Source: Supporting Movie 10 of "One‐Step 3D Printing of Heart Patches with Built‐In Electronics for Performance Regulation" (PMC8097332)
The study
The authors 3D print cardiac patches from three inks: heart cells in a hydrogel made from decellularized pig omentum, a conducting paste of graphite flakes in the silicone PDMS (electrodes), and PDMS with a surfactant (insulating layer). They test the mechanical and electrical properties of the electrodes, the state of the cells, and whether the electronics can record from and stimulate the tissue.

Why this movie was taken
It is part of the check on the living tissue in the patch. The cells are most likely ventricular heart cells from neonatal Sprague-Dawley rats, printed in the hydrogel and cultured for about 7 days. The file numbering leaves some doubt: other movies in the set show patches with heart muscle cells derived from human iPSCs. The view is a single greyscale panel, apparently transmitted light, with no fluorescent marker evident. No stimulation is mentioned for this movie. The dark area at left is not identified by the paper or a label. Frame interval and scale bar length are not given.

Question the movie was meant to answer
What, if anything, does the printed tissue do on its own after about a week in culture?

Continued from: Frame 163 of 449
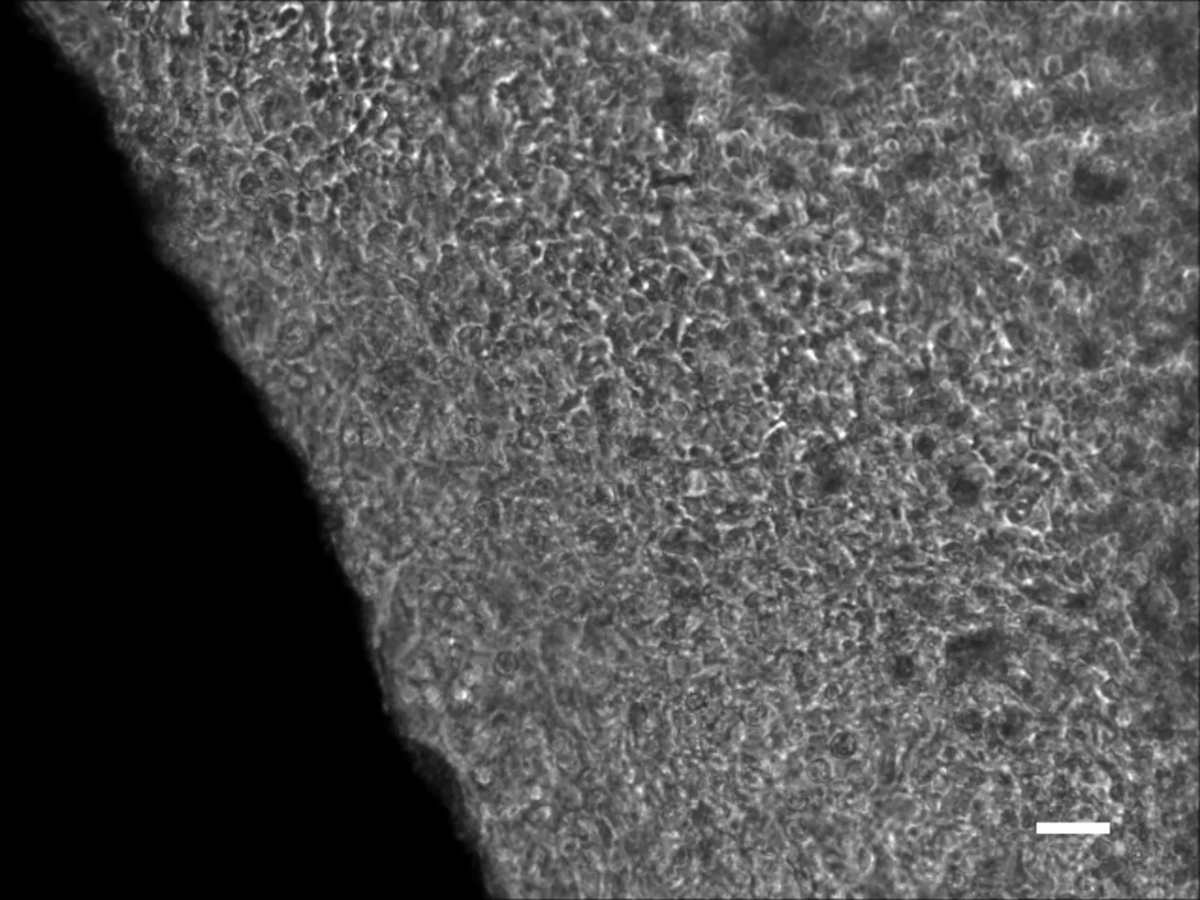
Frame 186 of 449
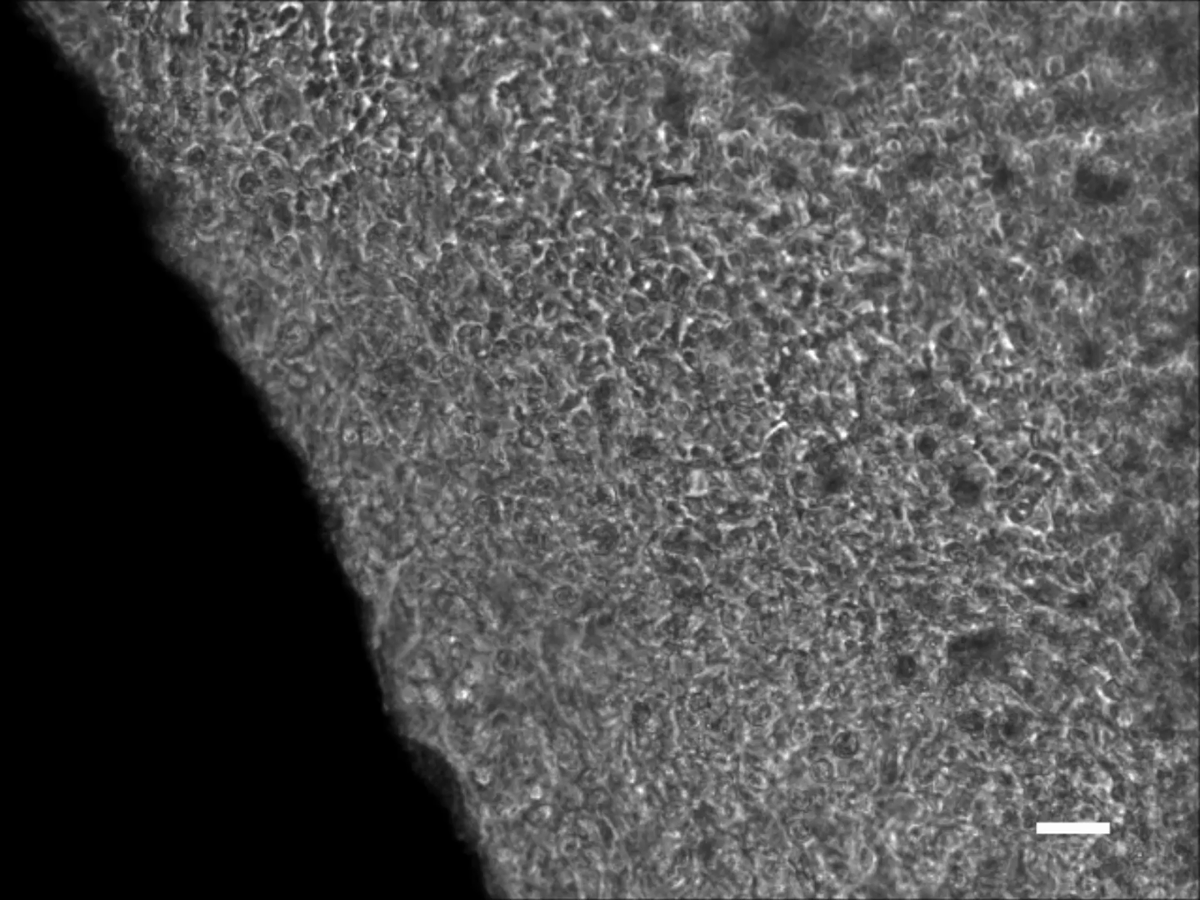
The tissue finishes its fifth beat, which peaks near frame 164, is relaxed by about frame 169, and then rests to the end of the interval with every cell back at its starting position.

The beat is lopsided in time. The swing toward the opaque edge takes about two to three frames, while the return is fastest just after the peak and trails off over about five. In heart muscle generally, shortening follows quickly on calcium release, whereas relaxation waits for calcium to be pumped back into the sarcoplasmic reticulum and out of the cell. A slow tail would also come from viscous recoil of the hydrogel and of passive neighbours, and this movie cannot separate the two. The complete return argues against sustained tension or contracture between beats.

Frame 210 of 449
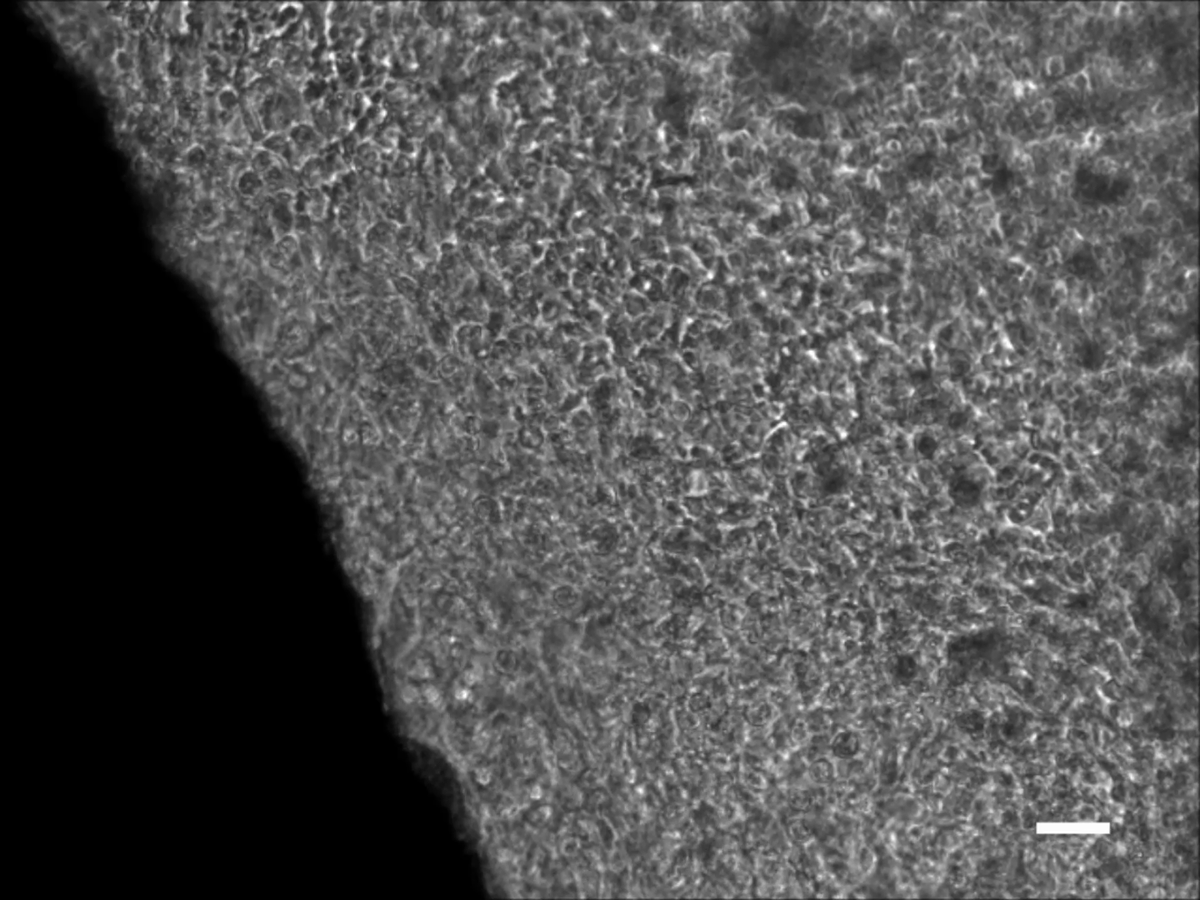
The tissue rests until about frame 195 and then gives its sixth beat, with the small tug first, the swing toward the opaque edge peaking near frame 200, and relaxation complete by about frame 206.

The beat is the same size as the five before it, to within a few per cent. So steady an amplitude suggests that about the same number of myocytes is recruited each time and that calcium stores are refilled fully in each pause. There is no alternation of strong and weak beats, which in heart muscle can appear when calcium cycling fails to recover between activations. The time since the last peak, about 36 frames, is also close to the two preceding cycles, so a fairly stable pacemaker probably drives this tissue, from inside or outside the view.

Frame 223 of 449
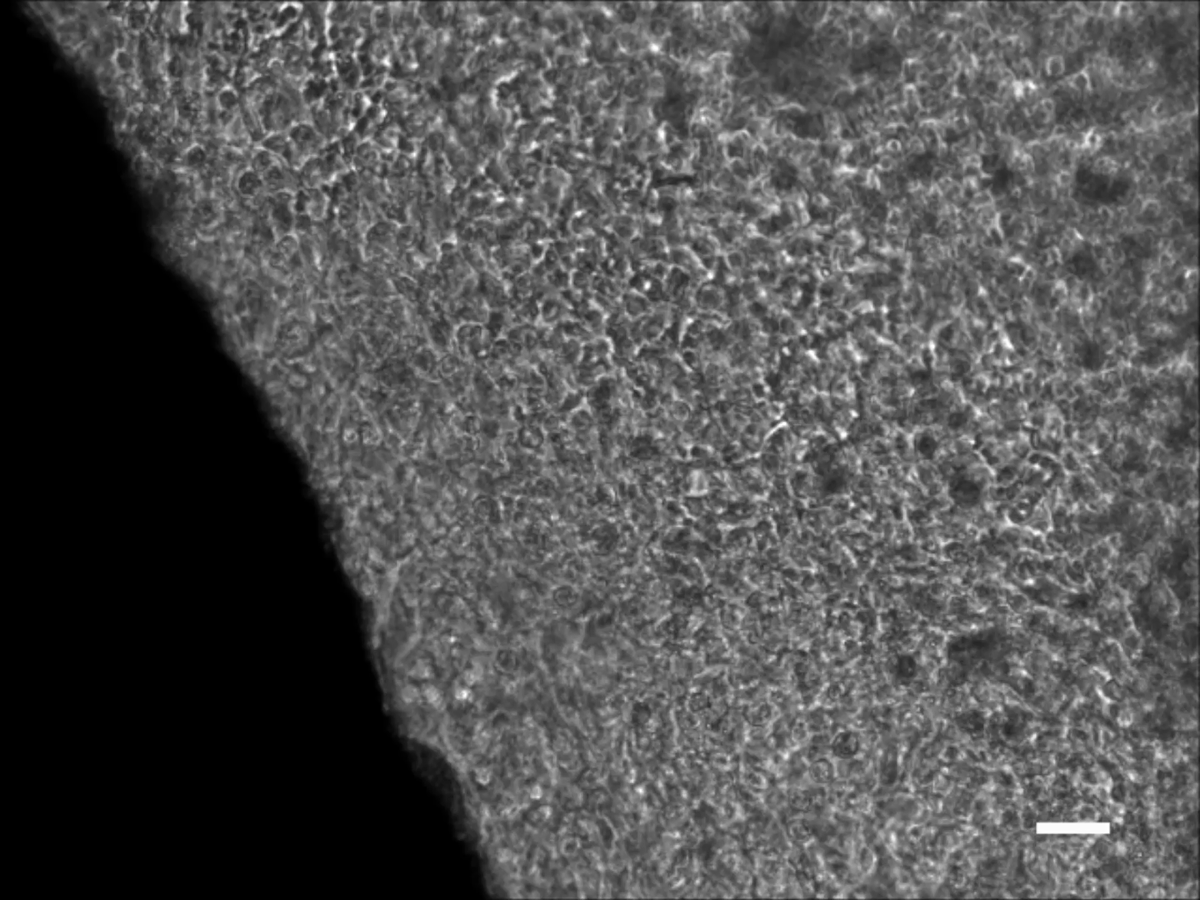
The tissue rests through this whole interval, which falls in the pause between two beats. The dark clumps, the angular cell outline and the bright-bordered cells hold their spacing, and the small residual recoil from the last beat has died away.

The myocytes are probably in diastole: in spontaneously beating heart cells the membrane potential drifts slowly toward threshold during this time, with nothing to see mechanically. The quiet is informative because the six beats before it came about every 31 to 36 frames; thirteen still frames starting some ten frames after the last peak are what that rhythm predicts. No group of cells twitches alone in the gap, so there is no sign here of extra local pacemakers moving the tissue out of step, though activity too weak to deform the gel would not show.

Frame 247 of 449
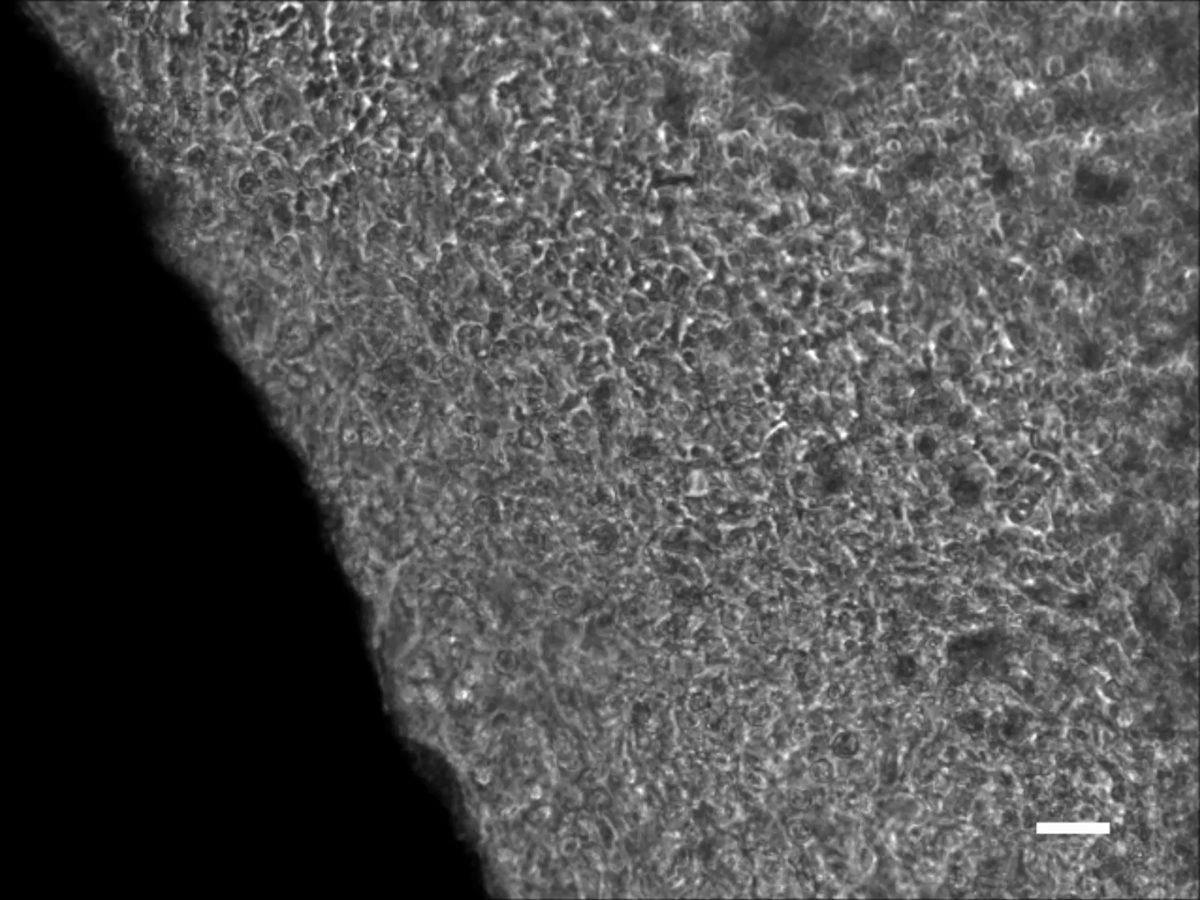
The tissue gives its seventh beat in this interval. It rests to about frame 230, the cells far from the opaque edge are tugged parallel to it, the field swings toward the edge with a peak near frame 236, and relaxation is complete by about frame 241. The cells then rest in the arrangement they held before.

The gap from the previous peak is about 36 frames, so the last four cycles are nearly equal. Force is also transmitted well: cells a long way from the opaque region and cells near it move within about a frame of one another once the main contraction begins. That needs mechanical continuity through gel and cell contacts, and probably electrical coupling too, since isolated beating clusters would pull at unrelated times.

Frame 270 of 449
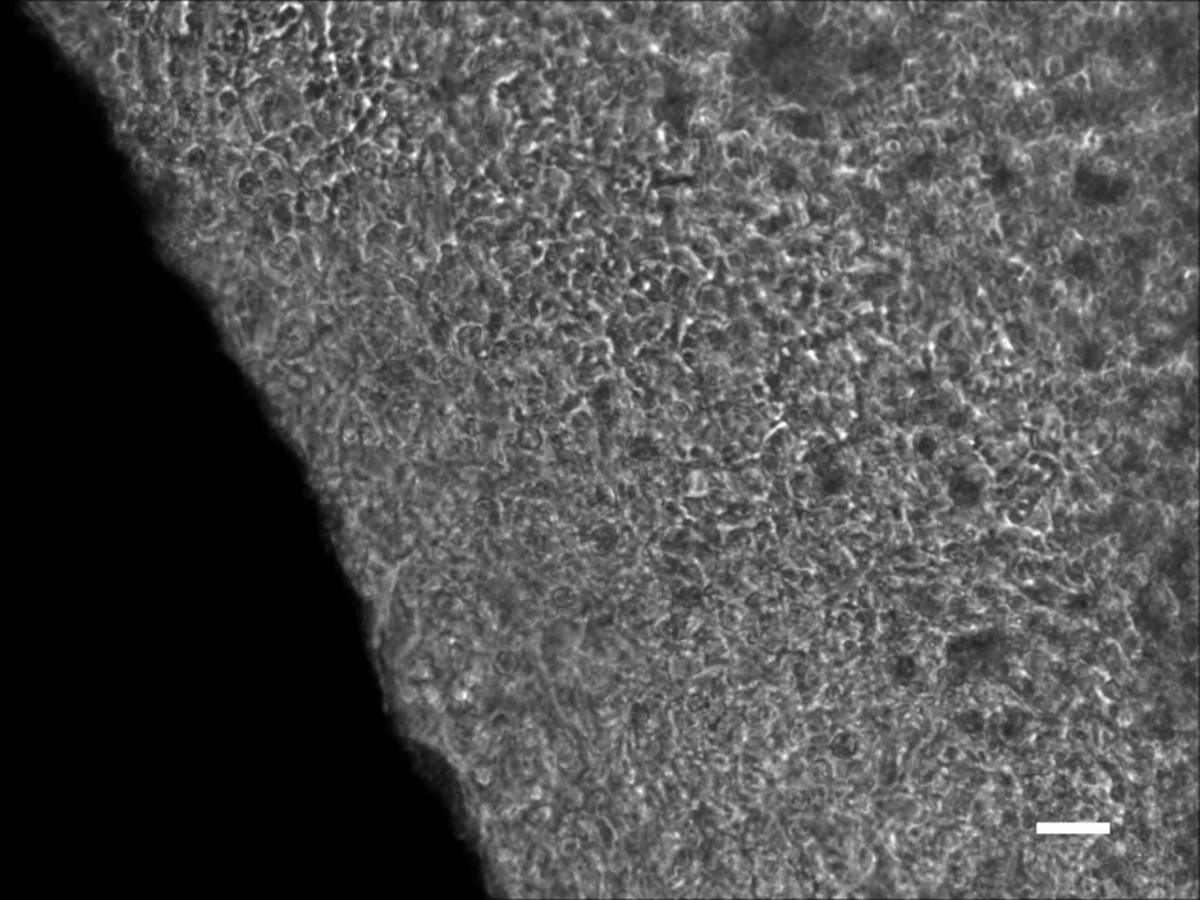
The tissue beats for the eighth time, and earlier than the recent rhythm predicted. It rests until about frame 261, shows the usual tug, and reaches a peak near frame 266, only about 30 frames after the previous one. At frame 270 it is still relaxing, with about a third of the movement left.

The early beat is as large as the others, so the shorter pause seems to have been enough for excitability and calcium stores to recover. The peak lasts about a frame longer than in the preceding few beats, but one frame is close to the limit of timing here. A sooner discharge could come from a faster drift to threshold in the same pacemaker cells or from another site firing first. The direction and order of movement are unchanged, which mildly favours a similar route of activation.

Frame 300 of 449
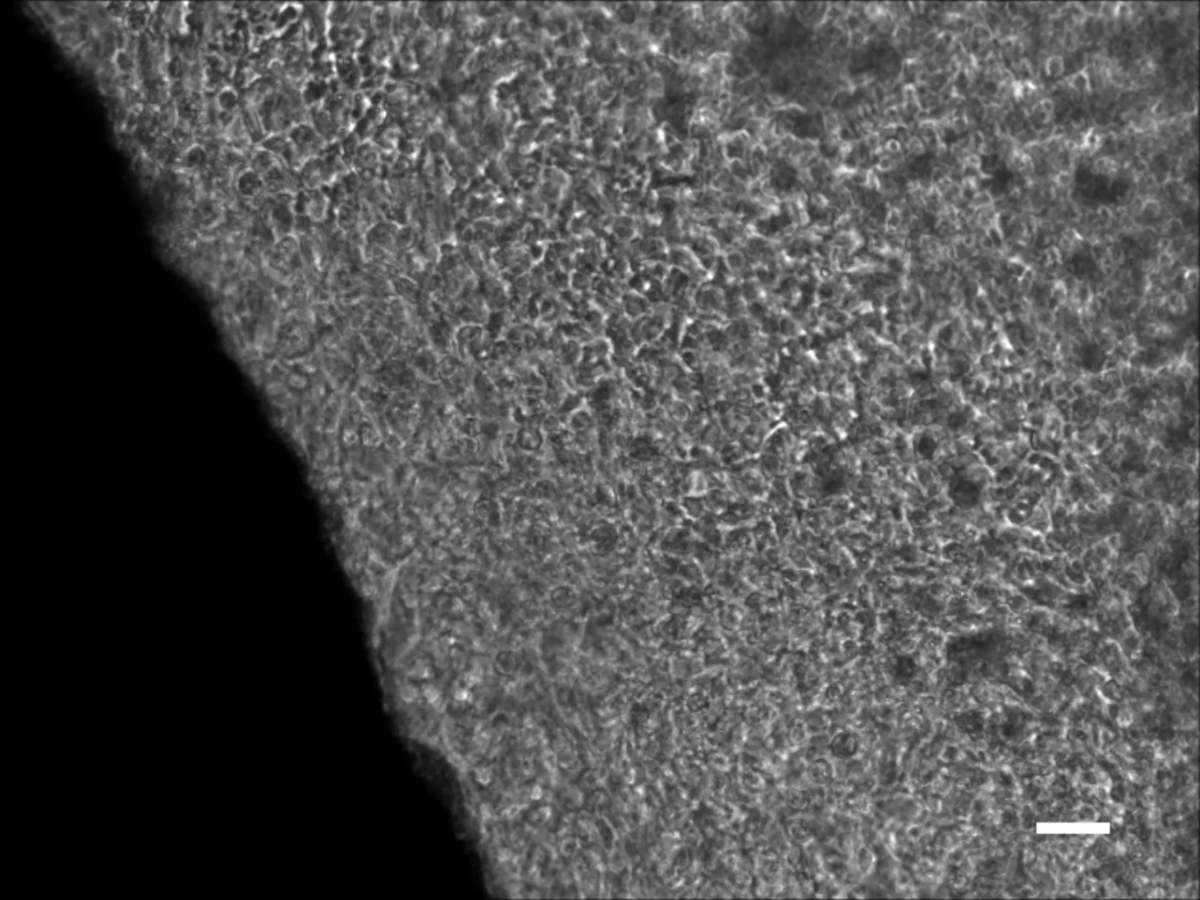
The tissue finishes relaxing, rests until about frame 292, and contracts for the ninth time, peaking near frame 297. At frame 300 it is on the way back, with about two-fifths of the movement left.

This cycle is also short, about 31 frames, so two quick cycles have followed four longer ones. Slow wandering of the interval is typical of unpaced heart cell cultures, and in monolayers of mouse ventricular cells the site where a beat starts switches frequently (PMC9541716). Either a change of pacemaker site or a temporary rise in one site's rate would fit. The movement map stays the same, so if the site did move, the muscle was still recruited in much the same way. The beat is no weaker, which again argues that recovery is complete well before the next discharge.

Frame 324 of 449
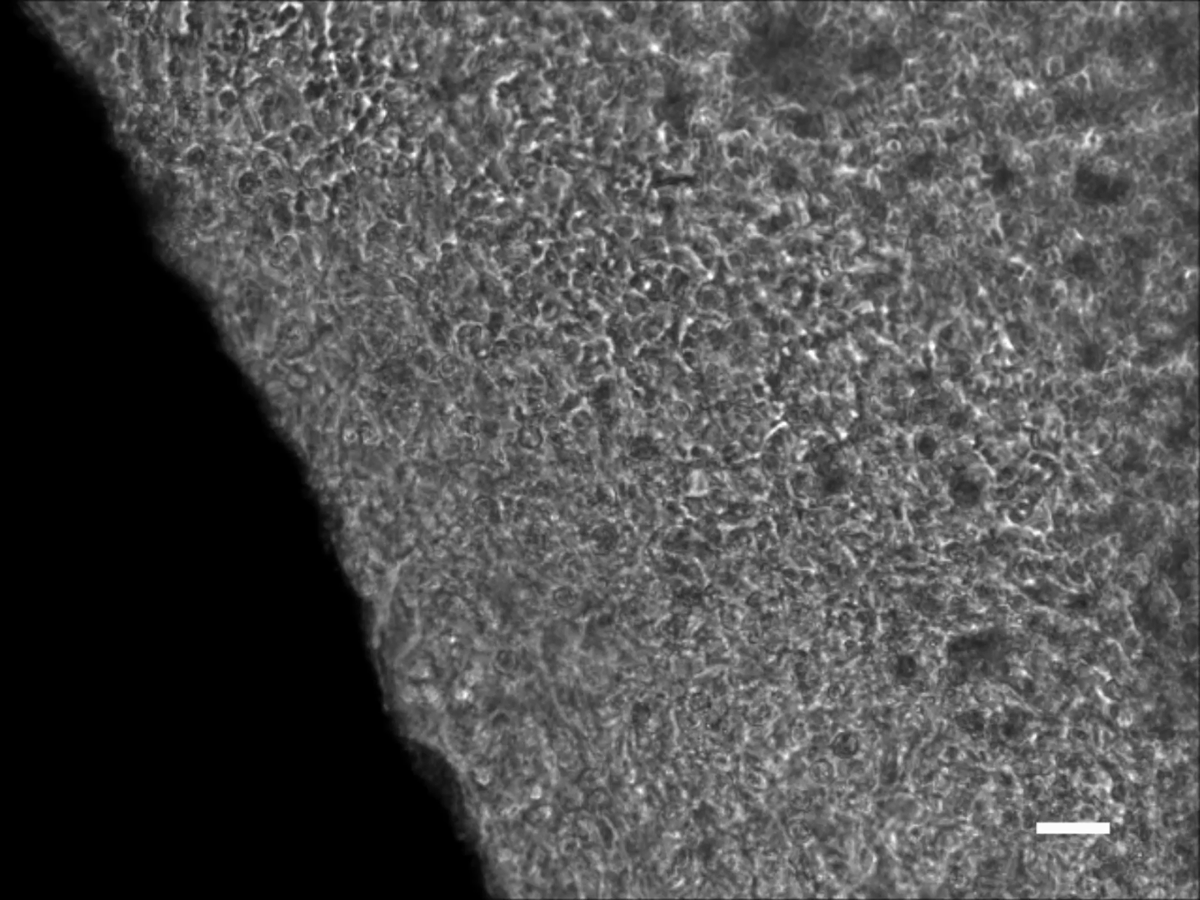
The tissue completes its relaxation within the first two or three frames and then rests for the remainder of the interval. The slender cells, the rounded outlines and the curved bright border return to the same places, beside the opaque edge as well as deep in the field.

The return to the same arrangement after nine beats means the cells and gel are behaving elastically: contraction stores energy in the matrix and neighbouring cells, and that energy pulls the myocytes back to length when calcium falls. If fibroblasts were compacting the gel or contracture were building up, the resting positions would converge on the border strip, and they do not. The slight softening of some cells at the beginning is the tail of the ninth beat. During the pause the myocytes are probably drifting back toward threshold, unseen in transmitted light.

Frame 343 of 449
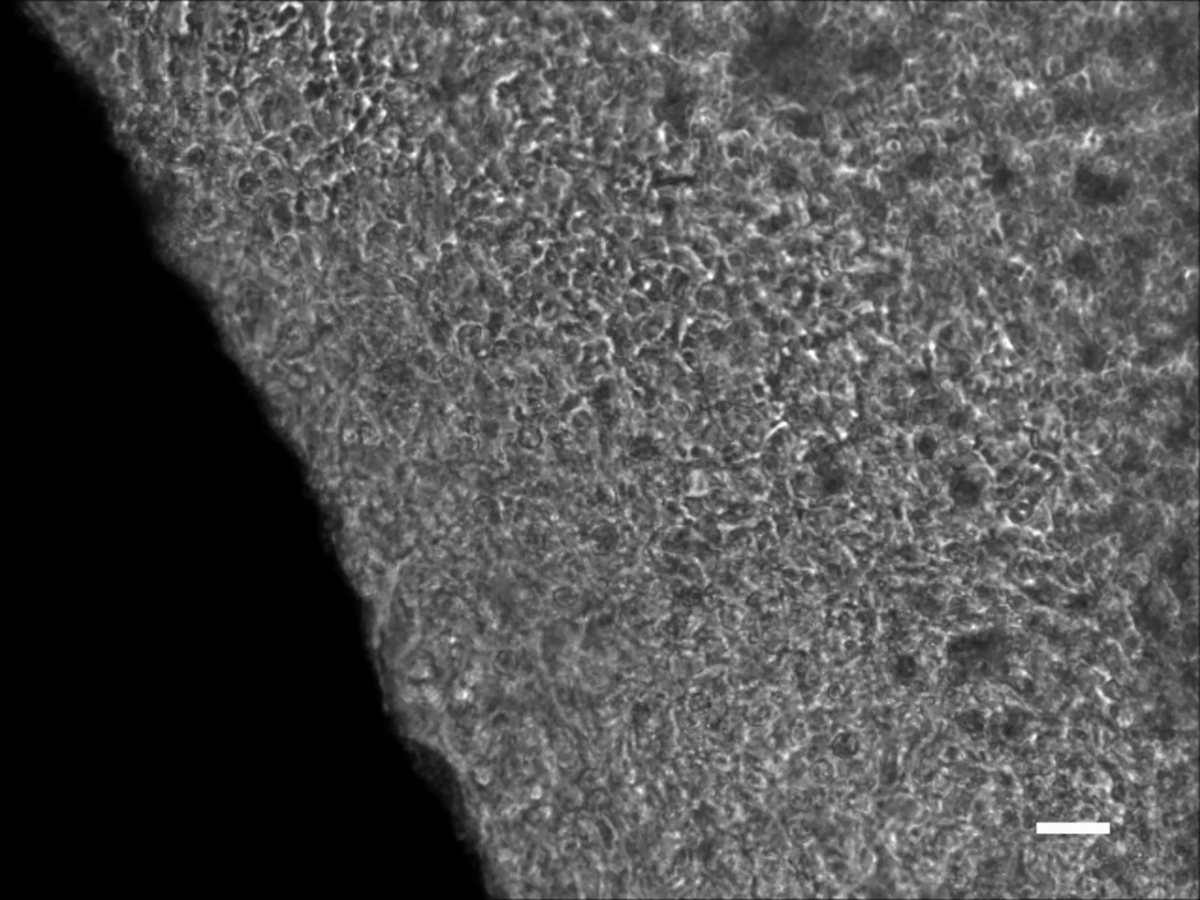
The tissue gives its tenth beat. It is still until about frame 328, is tugged parallel to the opaque edge, swings toward that edge with a peak near frame 333, and is relaxed again by about frame 338.

The interval from the ninth beat is about 36 frames, so the rhythm has returned to its longer cycle after two short ones. The pacemaker has evidently not changed for good; its rate wanders around a mean. Fixed-rate electrical stimulation would not give such uneven spacing, which supports a beat that arises in the tissue itself, although a stimulus with irregular timing cannot be excluded from the images. The movement is again shared by the whole cell-filled field, while the opaque edge stays fixed.

